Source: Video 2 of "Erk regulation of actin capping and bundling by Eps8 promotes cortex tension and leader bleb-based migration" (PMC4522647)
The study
The authors place human cancer cells, mainly A375 melanoma cells (carrying the B-Raf V600E mutation), in a non-adhesive, confined space between uncoated glass and an agarose slab. They film them and test what the actin-binding protein Eps8 and the kinase Erk do in the actin cortex, cell shape, cortex mechanics and cell movement.

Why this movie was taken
It is part of the basic description of confined cells, before Eps8 or Erk is perturbed; no knockdown or drug is mentioned for this movie. One A375 cell expresses Emerald-F-tractin, a fluorescent peptide that binds actin filaments, shown in greyscale (brighter means more label). It is a single panel: a spinning disk confocal time-lapse at the central Z-plane of the cell, at 37°C. The printed clock is in minutes and runs from 0 to 195 min. The interval is not stated for this movie; similar recordings in the paper used 5 min. Some frames in the file are repeats. Scale bar 5 µm according to the caption.

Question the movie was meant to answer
How do the shape, the position and the actin distribution of a confined, non-adherent cell behave over time?

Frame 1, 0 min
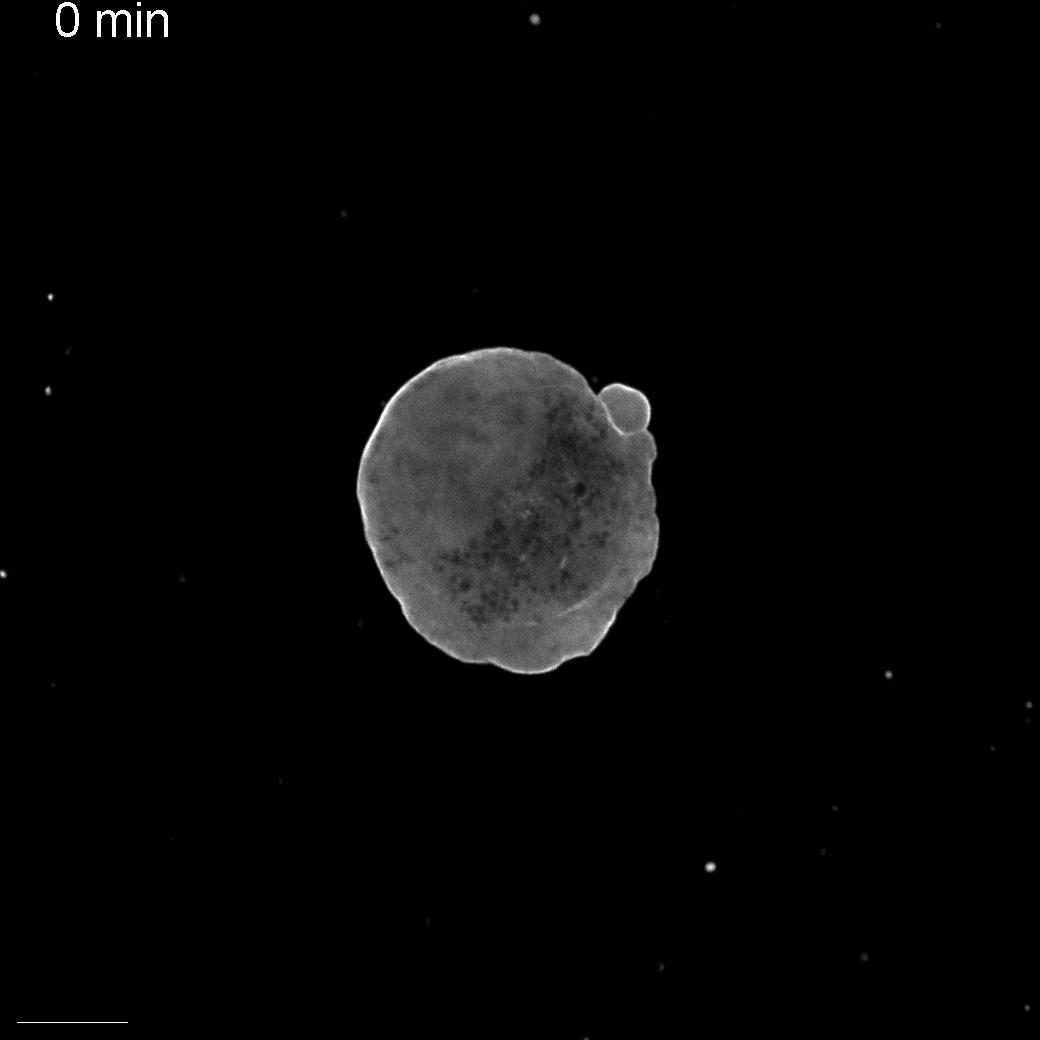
This A375 melanoma cell is squeezed between uncoated glass and agarose with almost nothing to adhere to, so its shape depends largely on its actin cortex, the thin actomyosin meshwork under the plasma membrane. In cells generally, myosin II tension in this layer pressurizes the cytoplasm. Where the cortex tears or the membrane detaches, pressure pushes the membrane out as a bleb, until new actin assembles beneath it and can pull it back. F-tractin reports filaments at the cortex, plus a diffuse pool of unbound probe. The movie asks whether this unperturbed cell stays round and in place or polarizes and moves.

At the start the cell is rounded, with no lamellipodium, and its cortex is already uneven: a continuous, bright rim follows the smooth side, while the opposite margin is thinner and scalloped. There, one small rounded bleb protrudes. It has its own F-tractin rim, so its cortex has probably re-formed, and a labelled line across its base looks like the original cortex. A faint arc inside the neighbouring margin may be cortex left behind by an earlier, broader bleb. The smooth interior region is probably the nucleus, beside cytoplasm crowded with probe-excluding organelles. One frame cannot show whether this asymmetry will persist.

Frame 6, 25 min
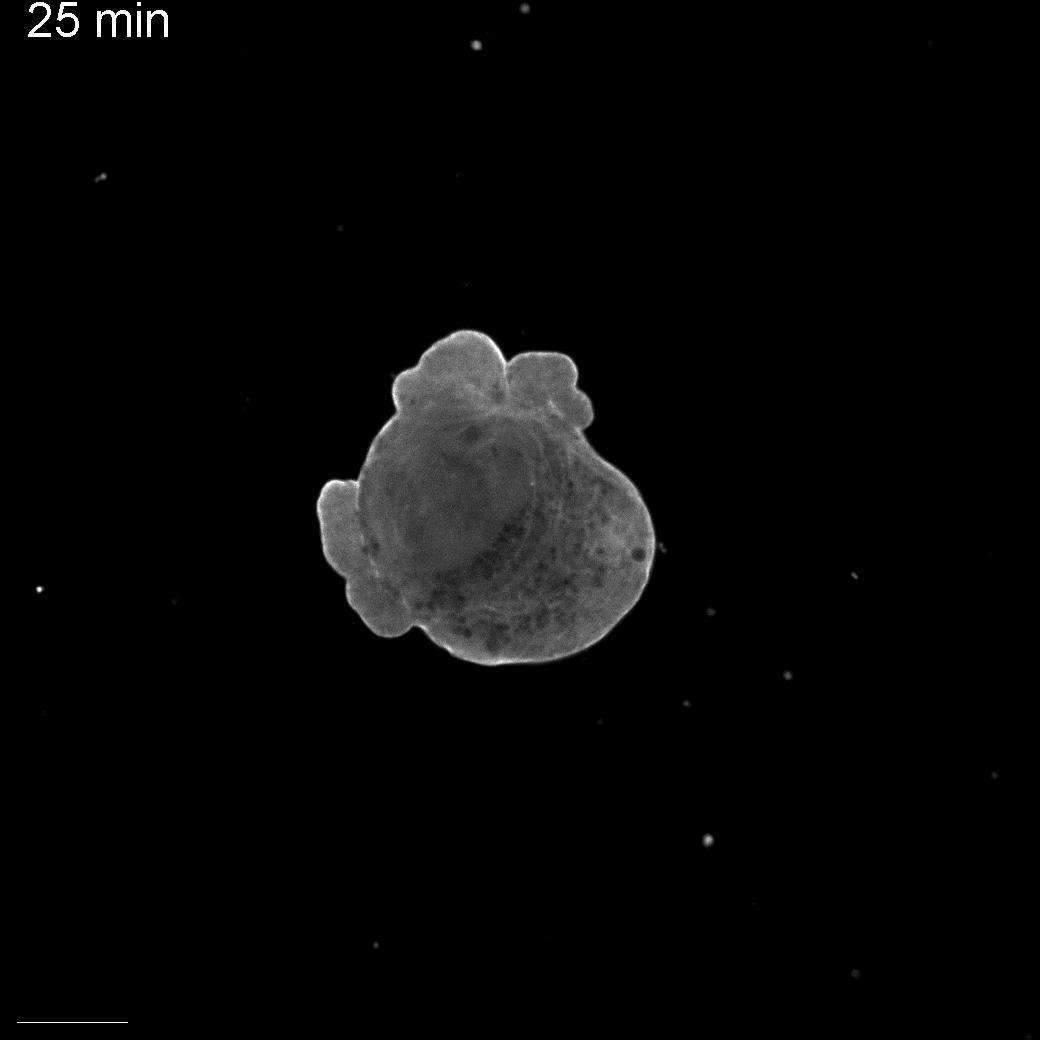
The cell is blebbing vigorously in place: its cortex fails at one site after another, without yet producing net travel. A bleb on the organelle-rich side at 5 min, with a sharp F-tractin line across its base, is gone by 10 min while others protrude nearby. This supports the idea of old cortex left at the base, and of a new cortex that can pull blebs back. The smooth, bright rim at 0 min was not a stable feature: by 25 min clusters of blebs emerge from that nuclear side.

One protrusion behaves differently. At 20 min the organelle-rich side swells beyond an internal F-tractin arc, probably the former cortex. By 25 min this has become a broad, smooth bulge filled with organelles, not just clear cytosol. Cortical tension around the nuclear half probably drives cytoplasm into this weaker region, relieving pressure there. Whether it will persist as a polarity axis or be retracted is still open.

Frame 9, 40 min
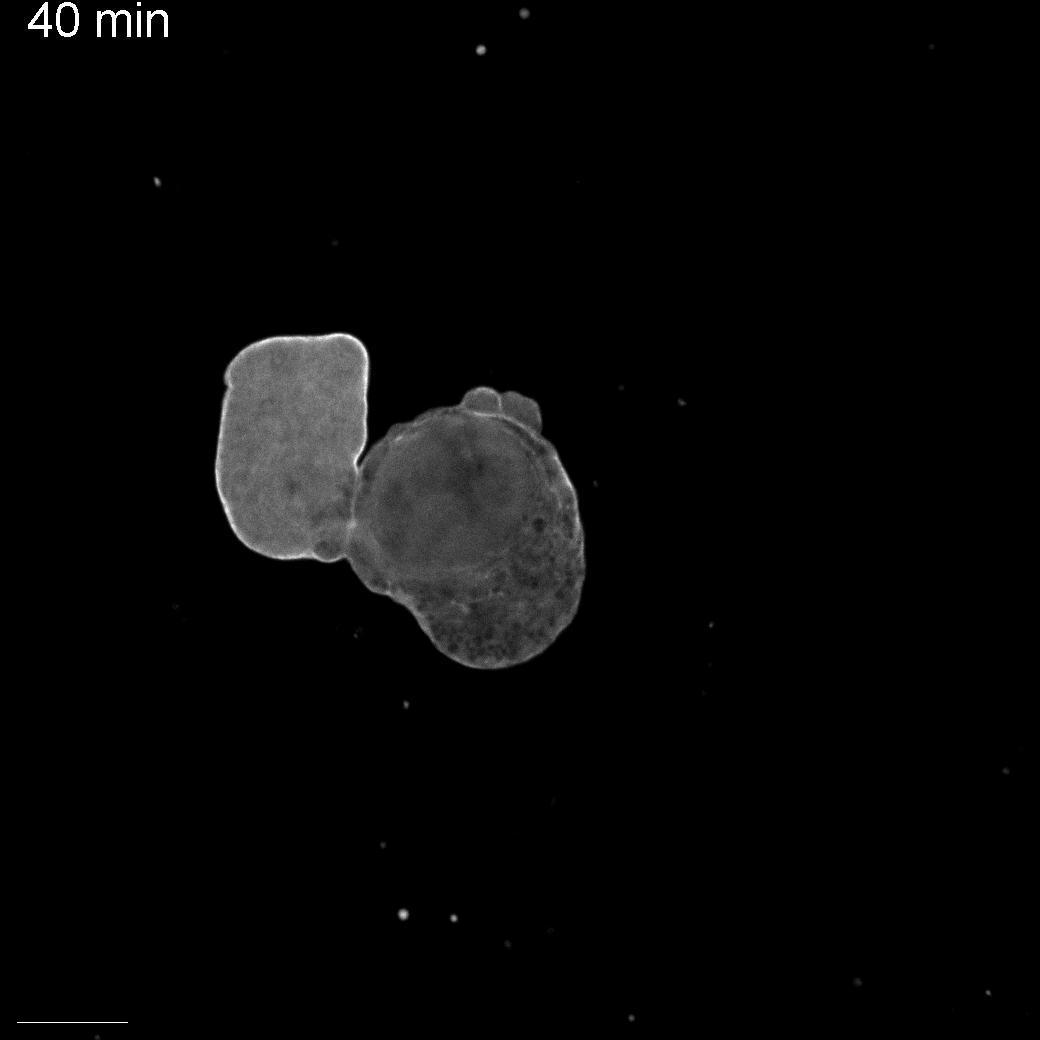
The cell has moved a large share of its cytosol into one giant bleb on the nuclear side, its strongest polarization so far. Small blebs there flatten by 30 min. By 35 min the same side has two competing outlets: a broad lobe capping the nucleus, with F-tractin filaments converging on a bright focus in it, and a narrow chain of blebs, whose F-tractin arcs between segments suggest repeated bursts through one weak spot. The lobe is gone by 40 min, its focus perhaps a contracting cortex, and the chain's region carries a bleb about three-fifths the area of the cell body in this plane; whether the chain inflated or a new bleb replaced it fell between frames.

The body shrinks and its organelles crowd together as the bleb fills, so contraction of the body cortex is probably driving cytosol through the narrow neck. Nucleus and most organelles stay behind. A continuous F-tractin rim, brighter than most of the body's, shows the bleb already has its own cortex. The organelle-side bulge has shrunk, so it was not the polarity axis. The nucleus has barely moved: polarization without clear travel.

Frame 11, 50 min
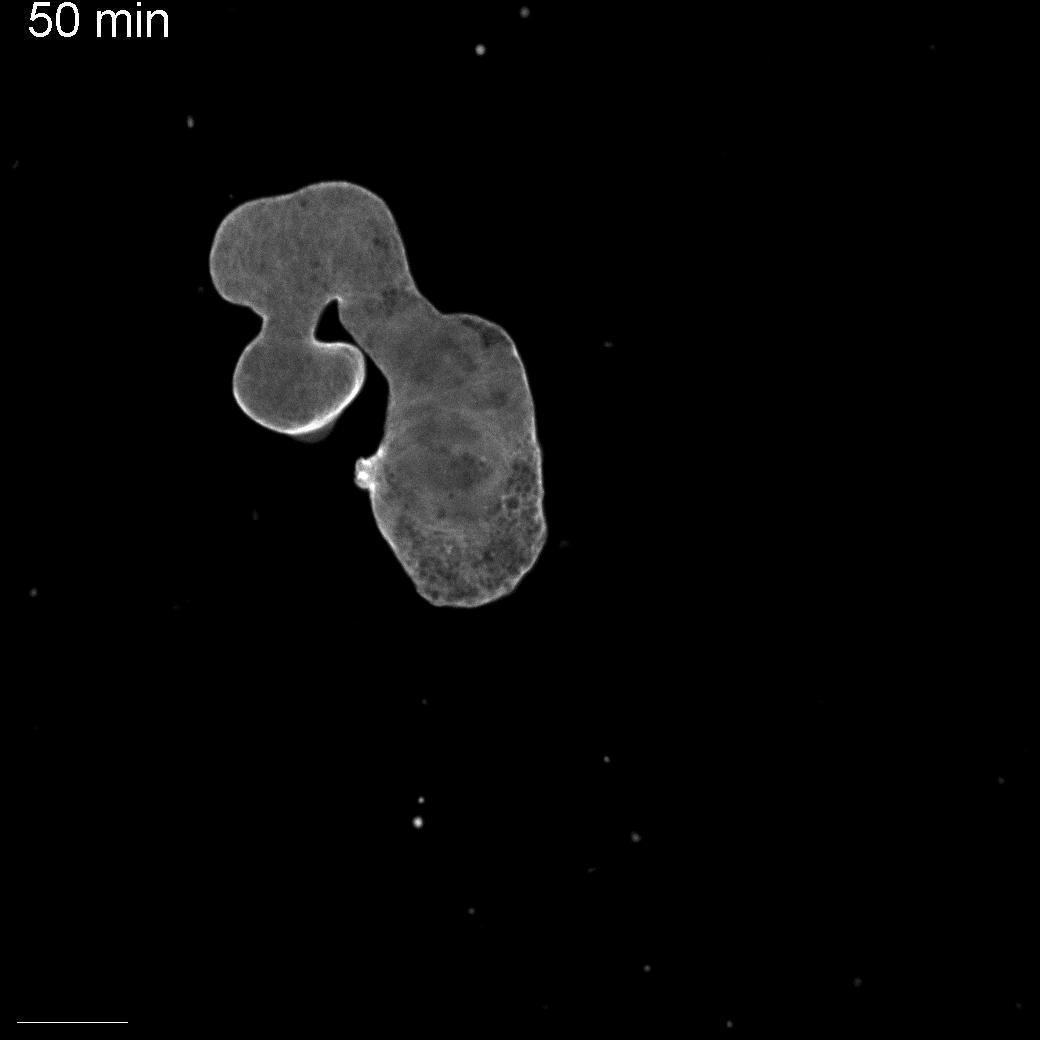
The cell turns a side-attached bleb into a long, organelle-poor front, after first relieving pressure in several directions. At 45 min the giant bleb has shrunk and F-tractin-labelled strands converge on its neck, while the body throws out rounded blebs on the opposite side. That suggests its cortex was contracting and sending cytosol back. By 50 min most of those blebs are gone, the body is smoother and elongated, and a broader neck feeds a two-lobed protrusion.

The rewiring itself fell between frames. A bright F-tractin knot on the body's flank sits within about 0.5 µm of the giant bleb's former neck, so it is probably the collapsed cortex of that neck or bleb. The smaller lobe occupies part of the giant bleb's old place but is now joined only to the other lobe. It could be a remnant cut off from its neck, or a new lobe filling space left by full retraction. Its outer edge carries a dense F-tractin crescent, which in one frame could mark a cortex that is contracting or one still being built; a faint bulge beyond it suggests local membrane detachment.

Organelles remain mostly at the rear, whose margin has advanced about 2.5 µm toward the protrusion. This is a first hint of displacement, though reshaping alone could explain it.

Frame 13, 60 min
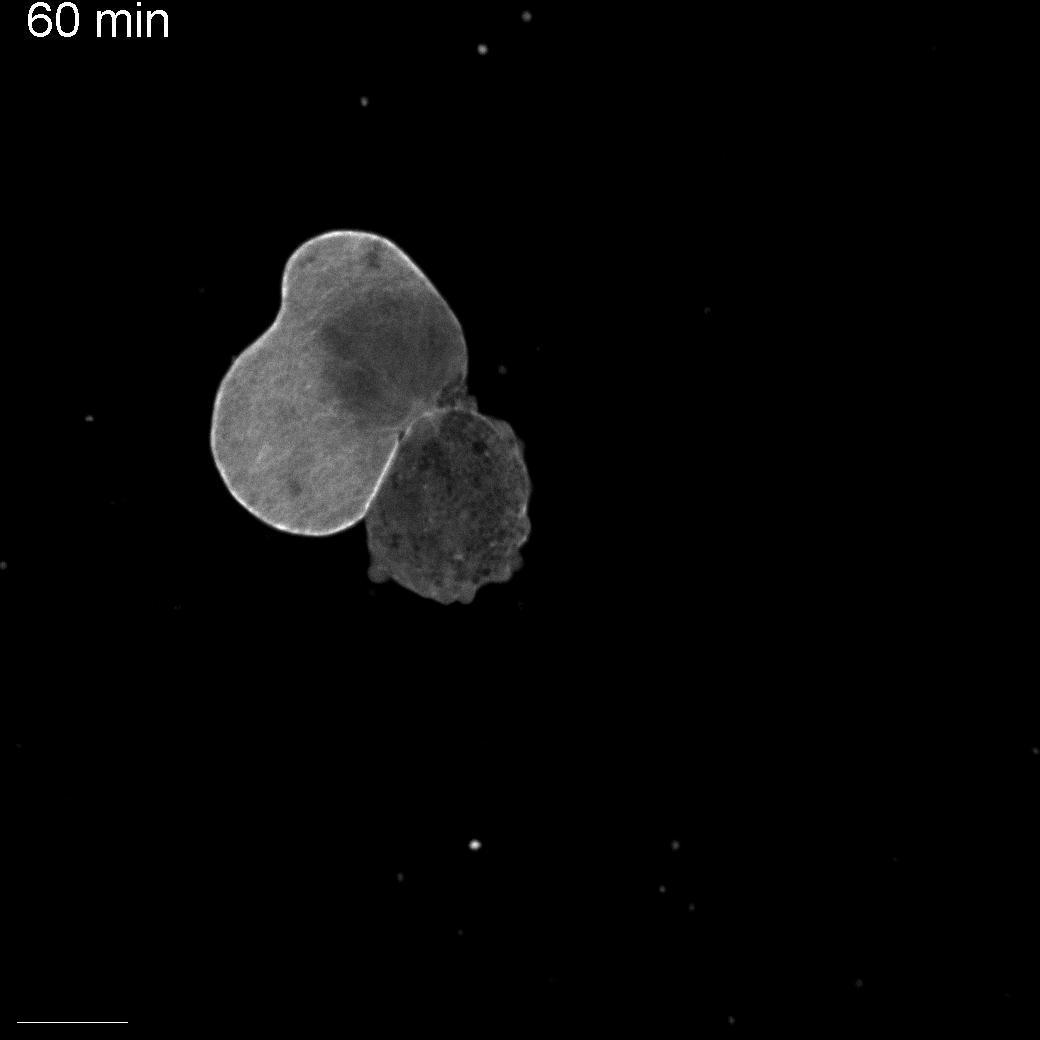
The cell has now pushed its probable nucleus through the neck, leaving a small, organelle-packed rear. At 55 min a smooth, probe-poor oval, probably the nucleus, lies ahead of a constriction marked by F-tractin. By 60 min it sits inside one large, bean-shaped front compartment, into which the two lobes and the neck have merged, and which covers about twice the rear's area in this plane. The rear has shrunk and its margin is crinkled with small blebs. Contraction of the rear and neck cortex probably squeezed out cytosol and nucleus, while the densely packed organelles stayed behind; the small blebs fit local cortical detachment under pressure, or surplus membrane.

The smaller lobe fills rather than drains: its area nearly doubles between 50 and 55 min. Its bright F-tractin rim persists meanwhile, so a cortex can carry dense actin while it expands, and a bright rim alone does not show retraction.

The rear margin, which had drawn in at 55 min, is back near its 50 min position and the far front has pulled in, so this is internal redistribution, not yet travel.

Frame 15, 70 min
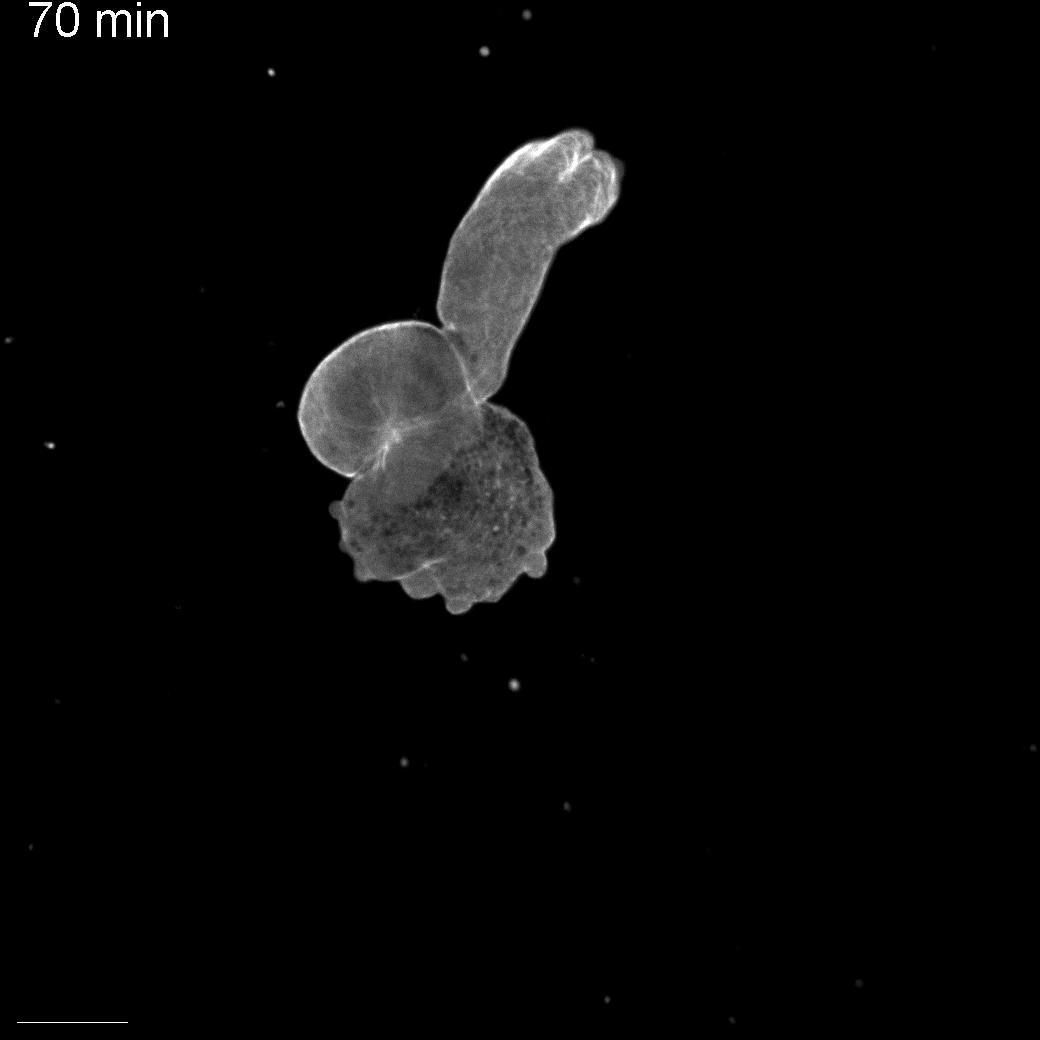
The cell has abandoned the front it built by 60 min and pushed its cytosol out in another direction. By 65 min the nuclear compartment is shrinking inside an intense F-tractin rim, while the organelle-rich body swells and sprouts larger blebs. This time the dense rim accompanies shrinkage, so its cortex is probably contracting and driving cytosol back through the neck.

A chain of blebs also breaks out beside the junction at 65 min, and by 70 min a long, organelle-poor protrusion extends from that area, as a giant bleb followed a chain at 35–40 min. Repeated ruptures may open a path that pressure then inflates. Dense, folded F-tractin at its tip suggests a re-formed cortex, perhaps wrinkling as it begins to retract.

The nuclear lobe is down to roughly a third of its area, with F-tractin strands converging on its neck. The smooth zone beyond could be nucleus slipping back or just cytosol. The rear margin has barely shifted: the polarity axis changes, but the cell still does not travel.

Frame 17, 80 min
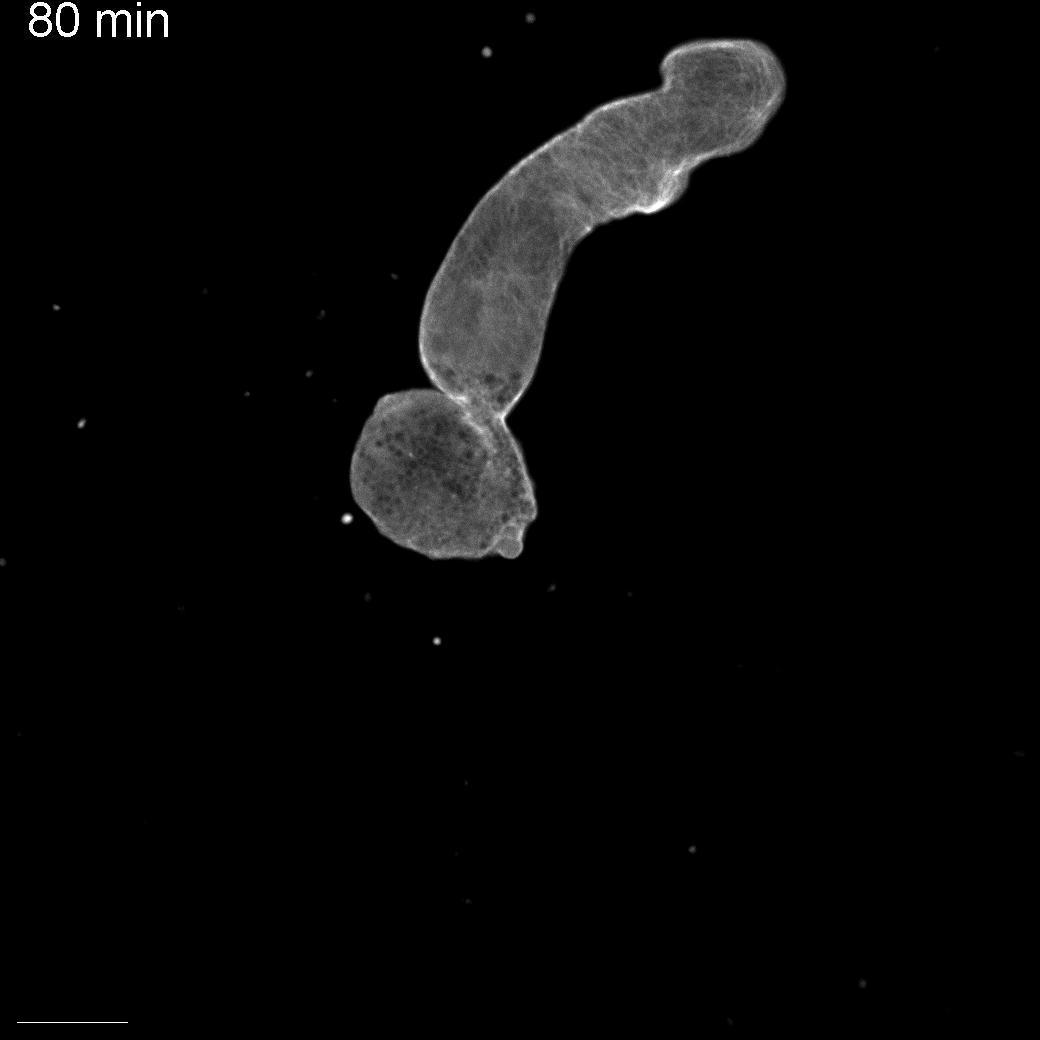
The cell commits to the new axis: it empties its nuclear lobe, then squeezes much of the body's contents into the long protrusion. By 75 min the lobe has collapsed into small, F-tractin-dense blebs beside the neck, and the protrusion base has widened. A smooth, probe-poor region then spans the neck and by 80 min is missing from the body, so the nucleus probably slipped back and passed into the new front, though its outline is indistinct. The shrunken rear is packed with organelles, and a few have collected just ahead of the neck.

At 75 min the tip narrows to an intensely labelled knob, as if contracting, but by 80 min it has reinflated and advanced. The wrinkled tip at 70 min therefore did not herald full retraction. A bright patch left on the flank is probably old knob cortex; fine transverse filaments now cross the shaft.

The rear margin has drawn in toward a nearly stationary neck, so this remains mostly elongation and internal transfer, although the cell's mass has clearly shifted forward.

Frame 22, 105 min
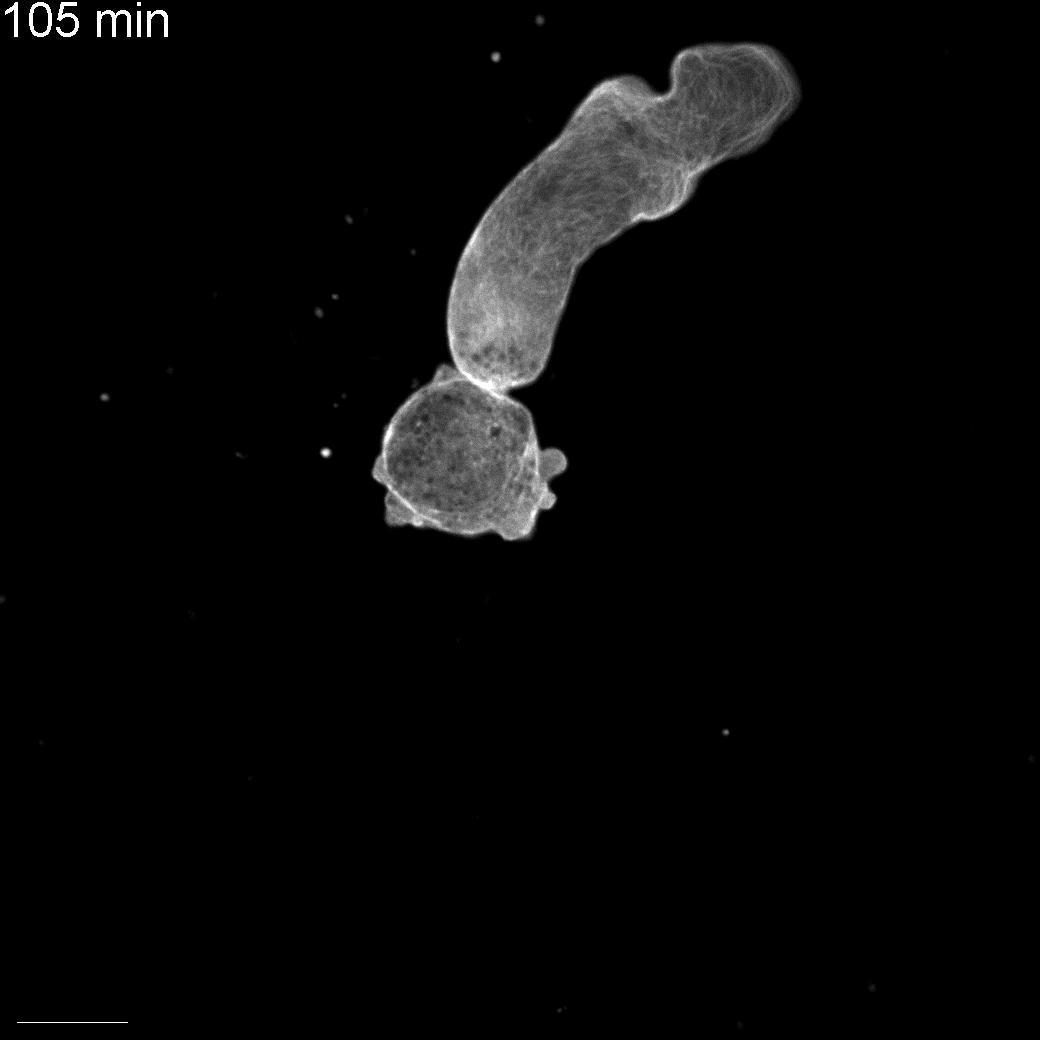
The cell has stopped switching axes and settled into a stable two-part state: a long front joined by a pinched neck to a small, contractile-looking rear. The front keeps nearly the same outline for 25 min, apart from a side bulge that forms near the tip at 85 min and persists.

The neck is briefly drawn out at 85 min with organelles inside it. By 90 min it has closed to a short, intensely F-tractin-labelled knot, and it stays tight, with the organelles mostly held in the rear. The front's cortex now shows arched and transverse filaments, with more label near the neck than at the tip. In other confined cells, cortical actin flows from the tip of large stable blebs toward the neck. This gradient fits such flow but does not show it.

The rear sheds pressure through small blebs, and by 100 min an inner F-tractin ring lies inside the blebbing margin, probably old cortex left as membrane detached.

Neck and rear shift by only about 1 µm, partly perhaps stage drift, so a stable polarity alone has not yet produced clear travel.

